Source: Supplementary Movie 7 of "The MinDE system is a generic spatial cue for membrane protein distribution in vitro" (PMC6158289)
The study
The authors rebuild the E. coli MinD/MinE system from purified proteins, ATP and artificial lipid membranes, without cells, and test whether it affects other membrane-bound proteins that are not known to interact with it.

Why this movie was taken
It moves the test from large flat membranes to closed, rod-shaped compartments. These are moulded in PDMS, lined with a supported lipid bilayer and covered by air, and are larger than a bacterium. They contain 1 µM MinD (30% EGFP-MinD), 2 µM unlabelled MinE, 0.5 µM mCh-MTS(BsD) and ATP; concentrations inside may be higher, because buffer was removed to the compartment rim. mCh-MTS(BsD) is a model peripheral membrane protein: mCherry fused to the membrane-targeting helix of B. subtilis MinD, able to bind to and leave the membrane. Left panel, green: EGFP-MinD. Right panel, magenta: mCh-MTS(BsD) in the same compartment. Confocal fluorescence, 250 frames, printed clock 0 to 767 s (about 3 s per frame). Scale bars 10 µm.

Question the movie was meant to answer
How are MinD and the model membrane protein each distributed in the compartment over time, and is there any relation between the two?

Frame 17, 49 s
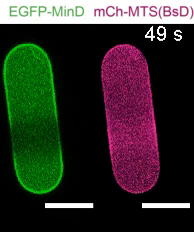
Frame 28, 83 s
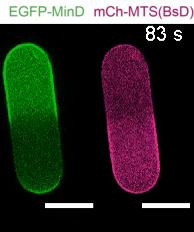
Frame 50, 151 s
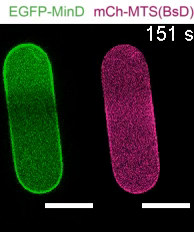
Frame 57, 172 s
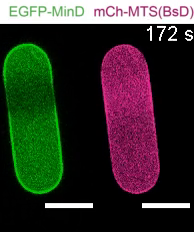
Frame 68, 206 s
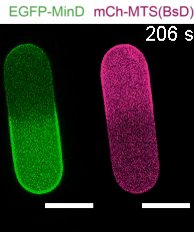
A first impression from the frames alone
Bystander level shows hysteresis against MinD, possibly because a finite shared pool lets one half of the rod set the level in the other. Seen: similar MinD signals go with different mCh-MTS(BsD) levels depending on phase. In the dense zone the bystander keeps falling for up to about 100 s while MinD at the cap hardly rises (570-625 s, also 403-499 s). At the next takeover it rises again at that same, still-coated pole (by 49, 172, 305, 403, 702 s). The notes treat the slow loss and the early return as two puzzles and invoke unseen MinE or slow displacement. Inference: mass action in a small closed volume could explain both. When MinD takes a free half, bystander is released, its dissolved level rises and more binds everywhere, including the old pole. As the old pole then clears, the opened membrane draws bystander from solution and the level on the dense zone sinks. MinDE would then act on a bystander about 30 µm away without contact. The dissolved pool is not measured here, and MinE build-up remains a rival.

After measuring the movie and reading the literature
Bystander protein's "memory" is mostly whole-image brightness change
In the one compartment filmed, a bystander membrane protein seems to remember earlier MinD levels, but most of this is a change shared by the whole image; a smaller part that follows the MinD cycle remains, and its cause, including a shared dissolved pool, was not shown.

MinD sweeps between the poles and the bystander, mCh-MTS, is low wherever MinD is bound. The first reader saw one MinD level go with different bystander levels and proposed that a limited dissolved pool lets one half of the rod set the other. The tests that would decide this (labelled MinE, a measured pool, a changed bystander amount, a second compartment) cannot be run here.

The raw loops exist, but most of their width is shared by the whole image. Removing one value per frame reduces bystander scatter at matched MinD from 15-22 to 5-8 grey levels in 10 of 10 wall bins, and present MinD then explains 94-96% of wall variance. That shared value is 56% slow trend, 15% linked to MinD coverage and 29% neither; it includes one-frame jumps such as 23% at 333 s. Focus, gain or bleaching are inferred causes. The correction would also remove a true pool, so it does not exclude one.

The long fall under constant MinD fails in 2 of 2 named windows: at 600-655 s both poles dim together, and at 403-499 s MinD rises from 114 to 152. The return at the old pole holds in 6 of 6 windows. MinD was falling in 5; in the first it was flat.

The pool idea has support. The common value rises at 6 of 6 takeovers at the wall, coated wall is higher at high coverage in 6 of 6 half-cycles, and total wall bystander does not fall with capacity. Its further predictions fail: free wall is higher in only 3 of 6 half-cycles, the interior rises at only 4 of 6 takeovers, and the free-minus-coated contrast shrinks in 6 of 6 instead of growing (54 to 39 with frame effects removed). Narrow gaps and blur weaken these tests; limiting to shallow gradients gives 59 to 43.

Open chambers with a large reservoir also show a MinD/bystander loop in 5 of 5 binding constructs, and none with soluble mCherry. It is a front/rear loop, so it shows only that a closed pool is not required for a loop. MinE may cause it but was not imaged.

Figures 4 and S14 show the kymograph and time averages; the authors propose local competition.

Verdict: mostly a whole-image change over a steep local rule. A smaller cycle-linked part is seen in this one compartment, and its cause is open.

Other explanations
(1) Finite shared bystander pool, main cause about 0.15. FOR: common value correlates with coverage, r = 0.57; rises at 6 of 6 takeovers and falls in 5 of 5 clearing phases at the wall, high-minus-low coverage at least zero in 6 of 6 half-cycles; total wall bystander does not fall with binding capacity (slope -0.26, SD 0.17; open reservoir 1, closed pool 0). AGAINST: interior rises in only 4 of 6 takeovers and 4-5 of 6 half-cycles (linear 4, log 5); interior slope -1.6 and wall total steps of +0.20 and -0.31 are beyond any closed pool. Free wall should gain too, but is higher in 3 and lower in 3 of 6 half-cycles (mean -0.04 log units at MinD 40-60). Free-minus-coated contrast should grow, but shrinks in 6 of 6 (model 54.5 to 39.4). Caveat: free gaps at high coverage are narrow, MinD there is higher.
(2) Local MinE build-up or wave age, contributor about 0.35. FOR: open chamber, lower bystander at the rear than the front at equal MinD: Movie 1 69.8 vs 93.9 at MinD 60-80; Movie 2 BsD 101.8 vs 122.9. Compartment: same sign in 7 of 7 MinD bins, but small (e.g. 93 vs 98, corrected). AGAINST: time since coating does not improve held-out prediction (0.616 vs 0.618). MinE unseen.
(3) Slow displacement, about 0.1: past MinD adds about 1%.

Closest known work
Nearest, opened: PMC6158289 (source): same movie, mechanism of local competition, asymmetric profiles; left over is only the coverage-linked weakening of exclusion, unreported in what I read. PMC8175580 (opened, passages): finite bulk volume shapes Min patterns; concerns MinD/MinE, not a bystander. PMC5473585 (opened, passages): MinDE in cell-shaped compartments; the passages read have no bystander. PMC4858940 (opened, passages): Min system alters abundance of peripheral membrane proteins in cells; no dynamics. PMC9262947: search listing only. Six literature searches gave no paper on bystander hysteresis; that is a limited search.

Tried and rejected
Raw cap loops as evidence: contaminated by whole-field drift. Multiplicative common factor: flicker proved closer to additive, so an additive version was run; it fits as well or better. Conservation of total bystander: favours a closed pool at the wall, but gives impossible values in the interior. Movie 1 wave direction was mislabelled left; the kymograph shows rightward movement, and a check uses rising/falling MinD instead. Movie 6: capacity barely changes. A check failed, rerun as a check.

